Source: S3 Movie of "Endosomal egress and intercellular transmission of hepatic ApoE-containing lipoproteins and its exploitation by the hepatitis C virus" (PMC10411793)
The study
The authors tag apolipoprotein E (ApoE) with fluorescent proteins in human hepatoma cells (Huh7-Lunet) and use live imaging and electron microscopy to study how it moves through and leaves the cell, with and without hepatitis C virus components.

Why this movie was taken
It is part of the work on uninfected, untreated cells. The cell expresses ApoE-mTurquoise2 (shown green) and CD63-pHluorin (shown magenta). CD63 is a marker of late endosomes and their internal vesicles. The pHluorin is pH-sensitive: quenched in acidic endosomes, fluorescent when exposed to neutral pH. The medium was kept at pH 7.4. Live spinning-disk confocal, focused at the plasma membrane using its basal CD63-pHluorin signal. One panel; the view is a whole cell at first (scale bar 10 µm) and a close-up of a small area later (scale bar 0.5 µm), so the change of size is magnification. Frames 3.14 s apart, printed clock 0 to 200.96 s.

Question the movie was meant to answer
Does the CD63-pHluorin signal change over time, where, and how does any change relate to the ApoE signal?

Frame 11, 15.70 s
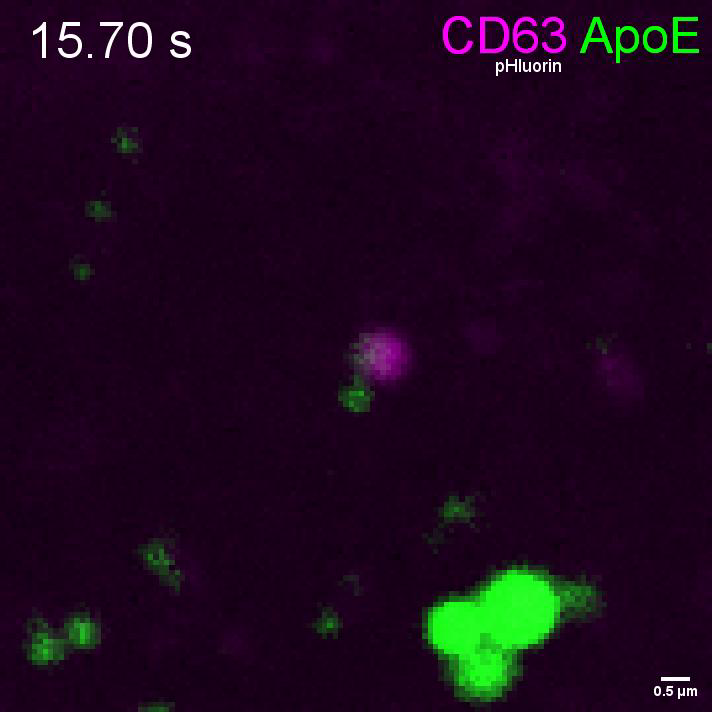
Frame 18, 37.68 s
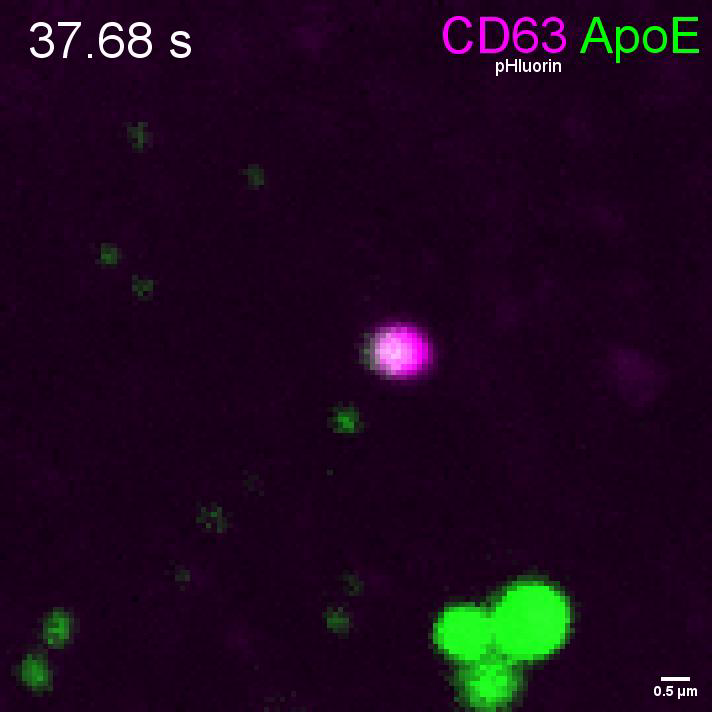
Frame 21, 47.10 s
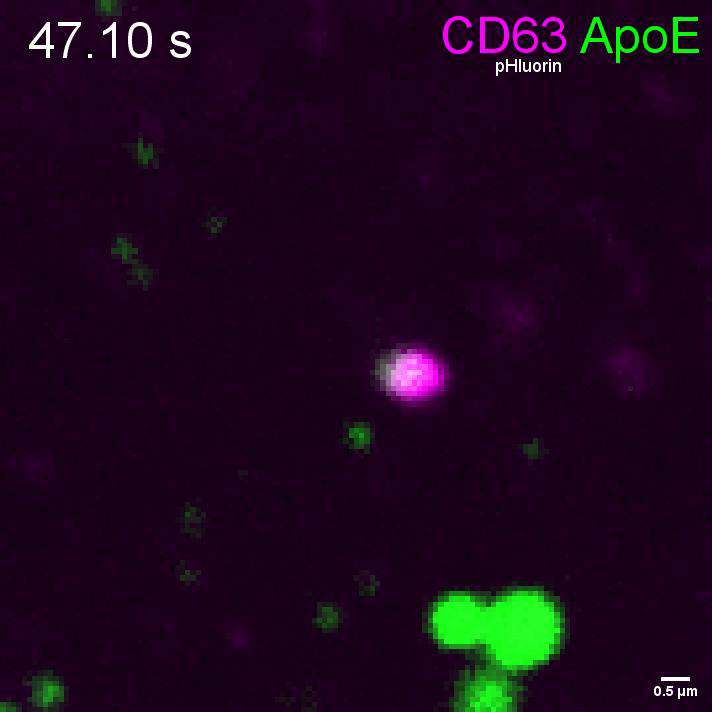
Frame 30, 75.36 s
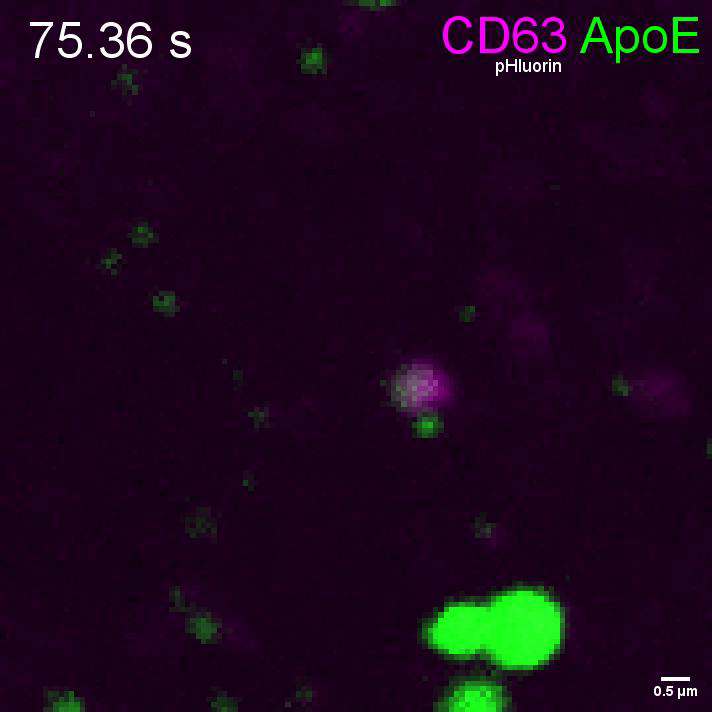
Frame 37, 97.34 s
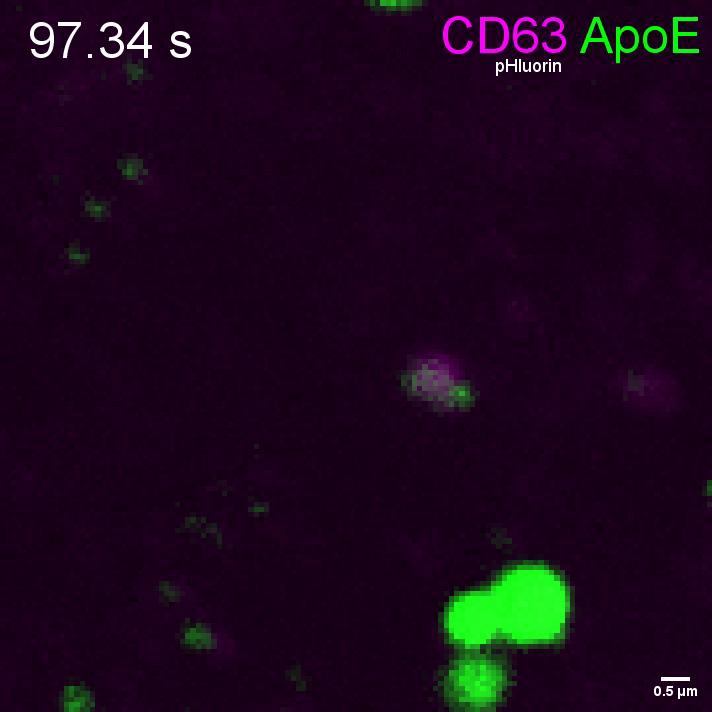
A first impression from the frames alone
One endosome site repeatedly neutralizes and dims: three main bright phases plus a partial rebound. Seen: CD63-pHluorin brightens sharply by 21.98 s, fades from about 66 s, partly rebounds at 84.78 s, flares at 109.90 s, rises again at 131.88 s and is nearly dark by 200.96 s. ApoE marks the site throughout. Known: pHluorin is quenched by acid, and CD63-pHluorin fusion signals are usually read as one rise and decay. Inference: recovery means much of the CD63 was hidden by acid rather than lost. This suits a fusion pore that opens and reseals, releasing vesicles in portions, better than one full emptying. Successive fusions of adjoining endosomes, fusion with neutral vesicles inside the cell, or movement in focus remain possible.

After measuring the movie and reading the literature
One endosome lights up and dims repeatedly
In one liver-derived cell, one endosome-sized spot brightened four times in its acid-sensitive CD63 label and dimmed between flashes, as if a compartment at the cell surface opened, closed, turned acid again and reopened, but opening to the outside was not tested and only this single spot was available.

Late endosomes that fuse with the cell surface expose their CD63 to neutral medium, and CD63-pHluorin then lights up. Did one site do this once or repeatedly? The evidence is one spot in one cell. The decisive tests (acid pulse of the medium, external dye, pH-insensitive CD63 in the same spot, bafilomycin) are absent and cannot be run here.

The repeated brightening is real. The signal rises to 581, falls to 166, recovers to 335, falls to 112, recovers to 325, falls to 122 and recovers to 367, climbing to 473; empty areas vary by about 5. Membrane texture and a neighbouring CD63 patch stay level, so the field did not lose focus. The spot makes four 2-fold rises; 0 of 921 pH-insensitive CD63-mCherry tracks in S1 and S2 make more than two. Those are other cells at another plane, and in S3 itself 4 of 11 ApoE tracks rise 2-fold at least once. Local movement therefore remains possible.

One part of the first reading must be corrected. Between frames 60 and 61 the scene jumps, and Fig 3H has a break from about 170 to 262 s. The last fade came about 90 s later than printed and is not continuous with the last flare.

What does the dimming mean? Fades take about 8-13 s; they look equal only with an assumed baseline. The spot does not broaden and no halo accompanies the fades, though a weak ring appears during the fourth rise. Signal lost returns within two or three frames. This suits acid quenching after resealing, then reopening, better than loss of CD63. Against this, the spot lengthens from frame 41 and ApoE puncta arrive before the first rebound, so successive fusion of neighbours is a serious rival; but later flares brighten both ends together.

Green at the site partly follows CD63, also in the authors' plot. Leak of pHluorin into the cyan channel, excited at 445 nm, could contribute, so ApoE in the bright body is less certain than it looks.

The paper plots all the peaks in Fig 3H but discusses only the first as probable fusion. Closing, re-acidifying and reopening of one endosome is established for transferrin receptor, with bafilomycin and two-colour tests. In the CD63 papers opened, events are long, mean 107 s, or open over 10 min, with no repeat opening in the passages read. What is left is a plausible CD63 example of a known behaviour, seen once, with the mechanism untested.

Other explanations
1. Successive fusions of adjoining endosomes, each then dimming (about 0.25). For: two-lobed shape from about frame 41; ApoE puncta arrive in frames 28-33, before the first rebound. Against: the first rebound brightens the original round body, and later increases cover both lobes together. 
2. Fusion with neutral compartments, or pH change inside the cell, without opening to the outside (about 0.12). For: contact with the medium is untested. Against: only that focus was set at the plasma membrane; the kinetics do not decide it. 
3. The object moves in depth, or exosomes stuck under the cell drift in focus (about 0.15). For: green co-varies with CD63; 4 of 11 ApoE tracks in S3 rise at least 2-fold. Against: width does not broaden while dimming, the field stays in focus, green changes less than CD63, and 0 of 921 CD63-mCherry tracks rise more than twice (other cells and plane). 
4. Display, bleaching or splice artefact in frames 11-60 (about 0.03): background and patch are steady and the authors' plot shows the same peaks. A splice does affect frames 60/61. 
Green co-variation may be pHluorin excited at 445 nm leaking into the cyan channel (channels at 445 and 488 nm); inference, not shown.

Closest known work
NEAREST: PMC4217495 (opened by keyword): TfR, B2AR and GluR1 with pH-sensitive tags; endosomes release part of their cargo, close, re-acidify and reopen at the same site, tested with bafilomycin and mCherry-SEP. Same behaviour. Left as new: CD63 late endosome in a hepatoma cell and four rises, in one event and without those tests. It cites Jullie 2014 (not opened).
PMC5839777 (opened): CD63-pHluorin fusions in HeLa, mean duration 106.55 s; no match for kiss, repeated, flicker, partial or reacidification.
PMC6080937 (opened): CD63-pHluorin in MDA-MB-231; sites stay fused more than 10 min; no re-dimming in passages read.
PMC7190671 (opened): the improved reporter; no repeat openings in passages read.
PMC11605659 (opened): CD63 compartments in beta cells, slow release; no repeats in passages read.
PMC4169479 (abstract only): transient fusion of Weibel-Palade bodies retaining cargo.

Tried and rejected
Whole-field focus change and bleaching. Lateral spread of CD63 as the main cause of dimming (no ring during fades; a weak ring at frames 49-50). Pure bleed-through as source of all green (green persists at frame 46 with CD63 nearly gone; slope not constant). Exact equality of the four time constants. Continuity of the last fade. Repeated large swings as a general property of CD63-mCherry endosomes. Not rejected: local movement in depth, neighbouring endosomes, fusion inside the cell.

